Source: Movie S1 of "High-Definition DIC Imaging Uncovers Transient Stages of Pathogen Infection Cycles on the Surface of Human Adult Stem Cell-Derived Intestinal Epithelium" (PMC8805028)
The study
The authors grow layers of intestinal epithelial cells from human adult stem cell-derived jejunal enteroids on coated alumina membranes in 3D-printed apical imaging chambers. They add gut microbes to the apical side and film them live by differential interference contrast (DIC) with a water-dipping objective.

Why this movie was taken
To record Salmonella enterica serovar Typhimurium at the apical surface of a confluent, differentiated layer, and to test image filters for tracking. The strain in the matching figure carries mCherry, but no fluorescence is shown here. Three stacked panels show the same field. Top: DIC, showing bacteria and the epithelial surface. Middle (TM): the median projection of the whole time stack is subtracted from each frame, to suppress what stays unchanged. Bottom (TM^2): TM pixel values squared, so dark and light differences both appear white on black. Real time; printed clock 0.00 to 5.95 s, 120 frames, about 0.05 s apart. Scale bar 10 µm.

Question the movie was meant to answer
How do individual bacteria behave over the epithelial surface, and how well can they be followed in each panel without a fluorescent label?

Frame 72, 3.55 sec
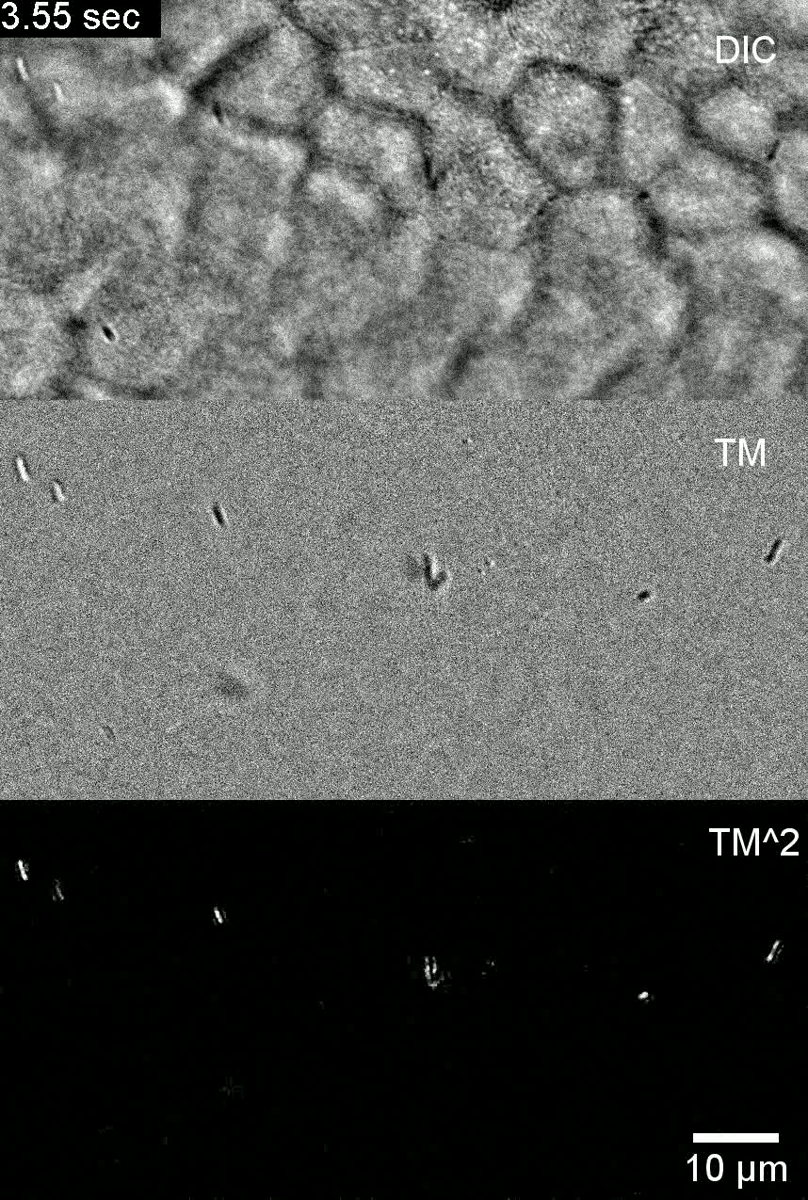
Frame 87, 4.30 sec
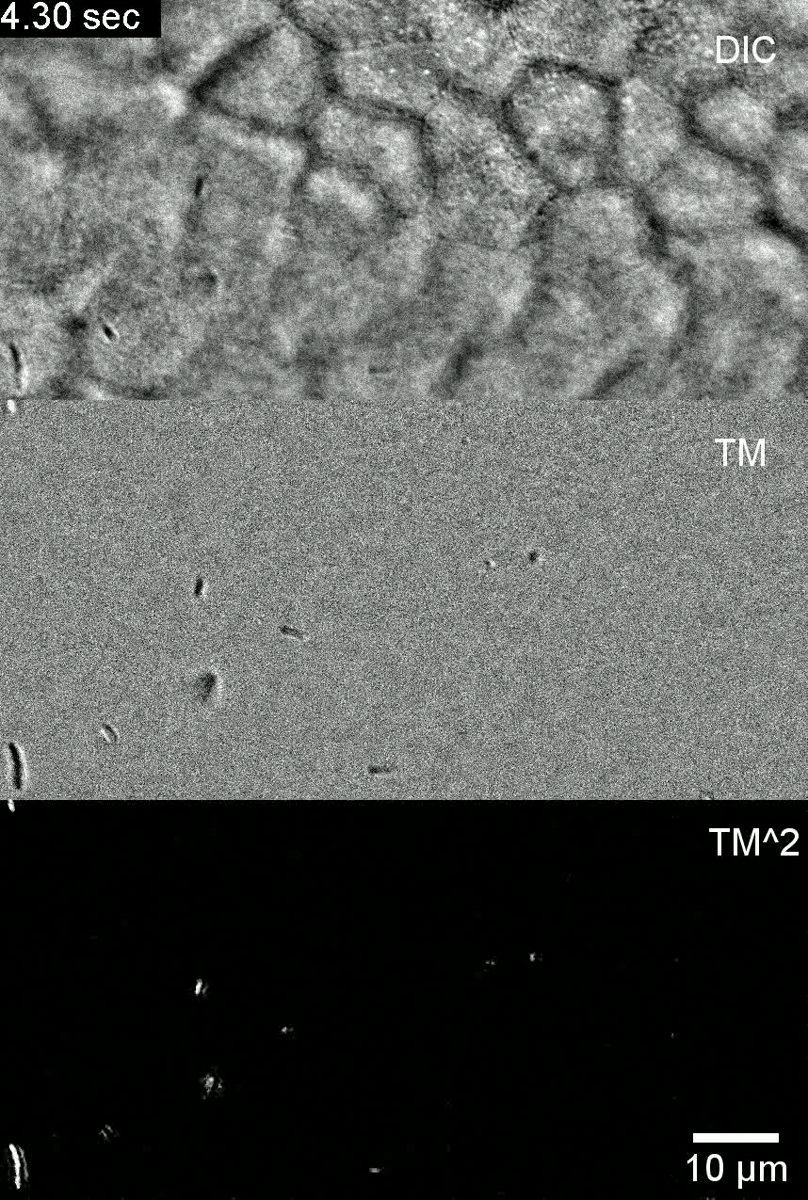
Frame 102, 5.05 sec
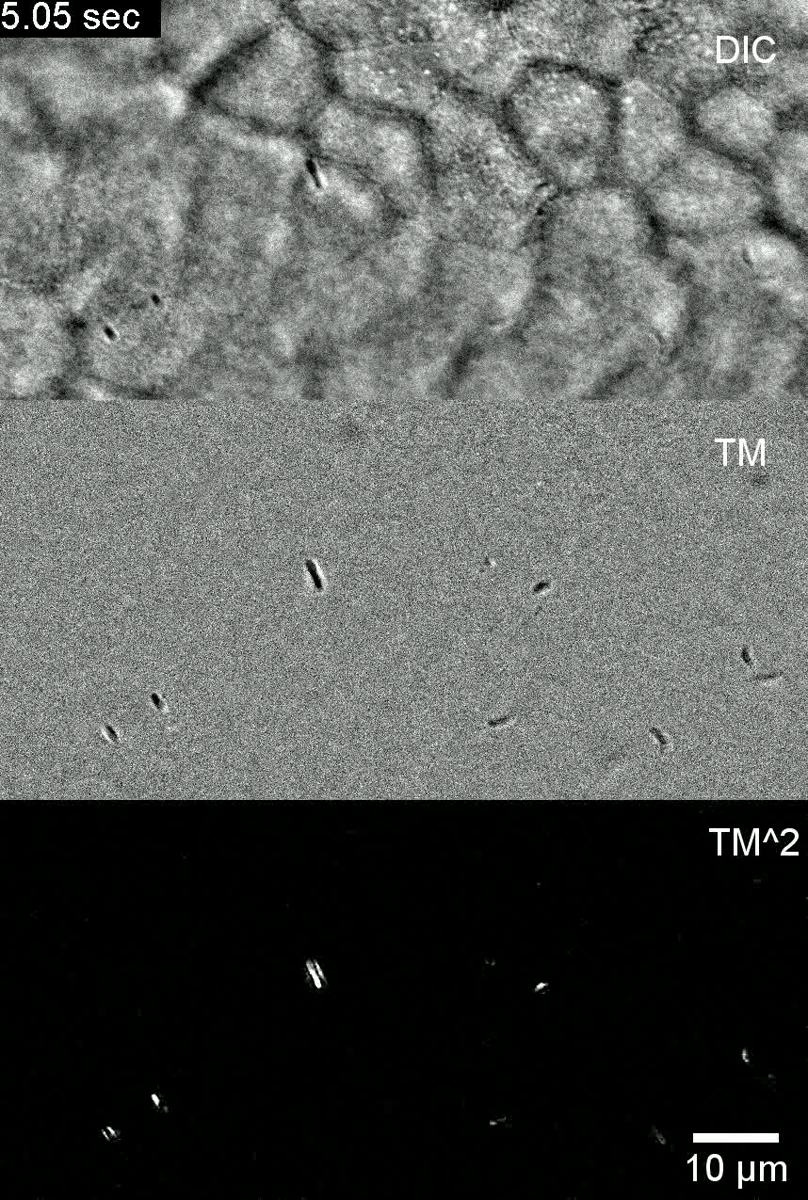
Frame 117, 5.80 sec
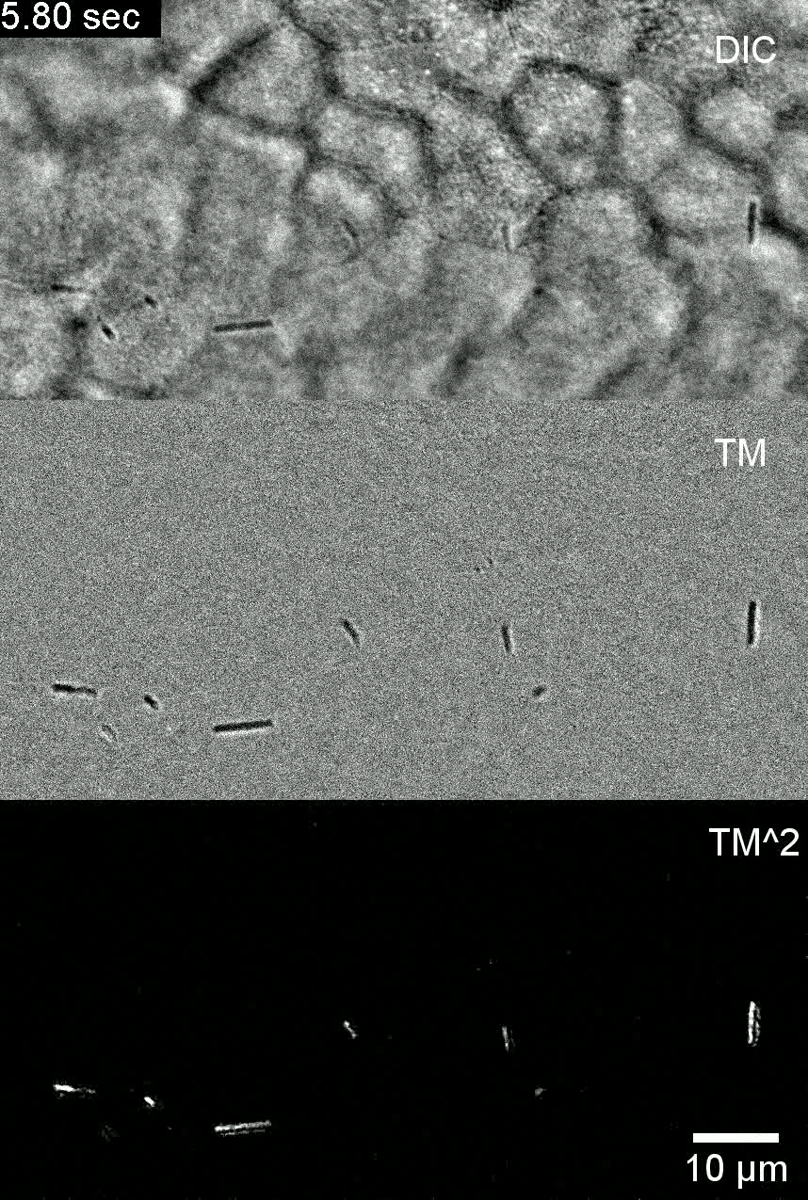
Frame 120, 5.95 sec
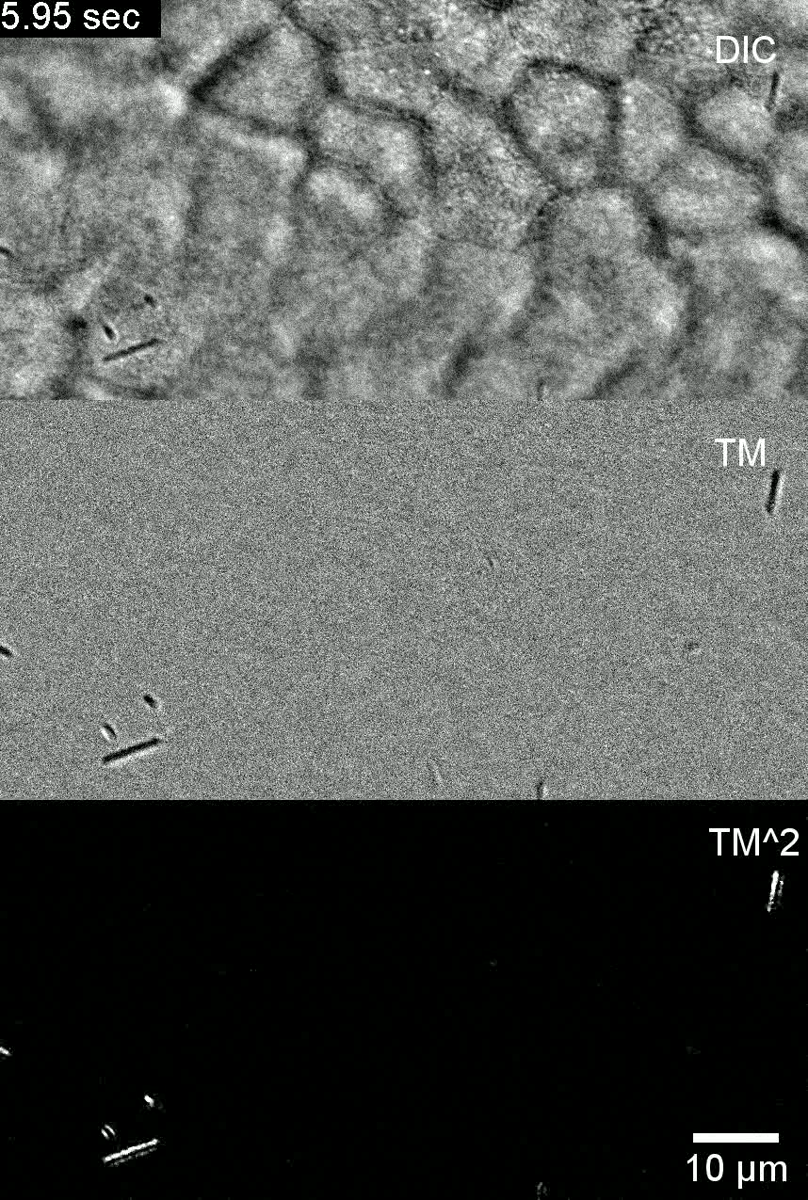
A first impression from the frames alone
The long-hovering bacterium may itself be the one that lands: it darkens, shifts toward the future site and disappears as the second held rod appears. Seen: the defocused body turns nearly in place for over 4 s. It darkens at about 4.30-4.55 s and is displaced by roughly 3 µm toward the later site by 4.75 s. A sharp short rod is there by 4.85-4.90 s and stays to the end, and no comparable defocused body is evident nearby in the later sampled frames. My earlier notes favoured a different, arriving cell because two blurs overlapped at 4.80-4.90 s. The timing, place and one-for-one replacement also fit a single cell descending, with the blurs being two ends of a tilted body. If so, this is a label-free landing from a hovering state rather than from a fast run, a different route to attachment than near-surface swimming. Identity is unresolved.

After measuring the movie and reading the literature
Hovering bacterium probably left; another bacterium landed
In one event, a blurred Salmonella hovering above a gut cell seems to turn into a bacterium stuck on that cell, but filtered frames show a second blurred body arriving and a blurred body leaving, so the lander was probably, though not certainly, a different swimmer.

What cannot be settled comes first: the movie has no z-stack or fluorescence, and the two bodies overlap in frames 98-99, so identity is inferred. This is one event in one movie; none of the three other movies can test it.

The proposal is that one Salmonella hovered over an enterocyte for more than four seconds and then settled on it. Much of the description holds. The blurred body stays near one place in the frames sampled, darkens in frames 87-93 and moves about 2.7 µm toward the later site by frame 96. A short sharp rod appears in frame 98 and stays to the end.

The one-for-one replacement does not hold. In frame 96 a second dark ring, the look of a strongly defocused bacterium, lies 5.7 µm from the hovering body; 0 of 72 other windows and 0 of 91 earlier frames at that place are as strong. Swimmers here have a median length of 2.9 µm, so one ordinary cell does not span that distance. In frame 97 two blobs are resolved. After the rod is sharp, a ring-like blur moves off through frames 100-106, ending about 5 µm away; 0 of 918 seven-frame runs elsewhere are as strong. The same filter readily sees the hovering body when it is faint (13 of 13 frames 40-52, z 7.1 or more).

There is contrary evidence. The newcomer is clear in only one frame before contact, and frame 95 is within noise. Five of seven exit frames are matched by 2-7 of 72 windows when taken singly. A path search was beaten by 13% of other-time starts. Later than frame 107 the blur merges with static residue.

If two cells crossed, the simplest pairing is that the newcomer stayed and the hovering cell left: total links of 28.6 against 37.1 px, prediction errors of 28.8 against 33.0 px, and smoother focus. These margins are small, and the blur's own motion slightly favours the swap. I give 70% to the newcomer landing and 20% to the swap. Why the cell stopped is untested.

The paper's figures plot populations of tracks or start after attachment; none shows this event. Landing, stopping and take-off, with defocused cells seen as rings, were described for Salmonella on HeLa cells in PMC3406100. What remains is probably an ordinary landing and an ordinary departure that crossed.

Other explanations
(1) The hovering cell lands and the newcomer leaves (identities swapped in frames 97-98): about 20%. For: earlier darkening and drift toward the site; constant velocity for the blur. Against: longer total links and less continuous focus.
(2) One tilted or pivoting cell, the first reader's version: about 5%. For: blur and rod stay 2.0-3.2 µm apart in frames 97-104 while the blur swings round the rod, and the frame-96 ring rests on one frame. Against: 5.7 µm separation in frame 96, and about 5 µm in frames 105-106.
(3) A hovering pair or dividing doublet splits and one daughter lands: about 3%. For: the body sometimes looks two-lobed (frame 94). Against: the other object is already ring-shaped and far off in frame 96.
(4) Filter artefact: about 2%. I measured the top DIC panel; results agree with the background taken from frames 1-86 or from all frames. A slow background residue does contaminate the region after frame 107.

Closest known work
PMC3406100 (opened, passages read), the nearest: Salmonella on HeLa cells by DIC and GFP; defines landing, near-surface swimming, stopping and take-off, with out-of-focus GFP bacteria seen as rings; median landing and take-off 0.4 s. Same: a ring-like body comes in and stops, another goes out of focus. Differs: enteroid-derived layer, label-free, and two cells crossing at one site. Nothing general is left as new; only this single crossing.
PMC9325389 (opened, passages read): motile Salmonella doublets on glass and enteroid layers with stronger binding; bears on rival 3 only.
PMC8805028 (source, read in part): attachment and lingering after contact, not the landing.
PMC6759568 (not opened; abstract opening only): label-free tracking of Pseudomonas in bulk and at a surface; a method that could settle height.

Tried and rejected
Two-Gaussian fits alone left the second component poorly constrained in frames 95-96, so I used ring templates and then a stricter version taking the best of five radii in target and null alike; this weakened single exit frames but kept frame 96 and the seven-frame run. The path search gave nothing against other-time nulls (13% as strong; 6 of 6 at the same place), only against same-frame starts. Following the blur after frame 107 was dropped because of static residue. No sharp swimmer track enters the site in frames 91-97 (whole-field view), so the first reader's first refuting condition is not met in sharp focus. A defocus series of a fixed rod is not available, so heights were not estimated.

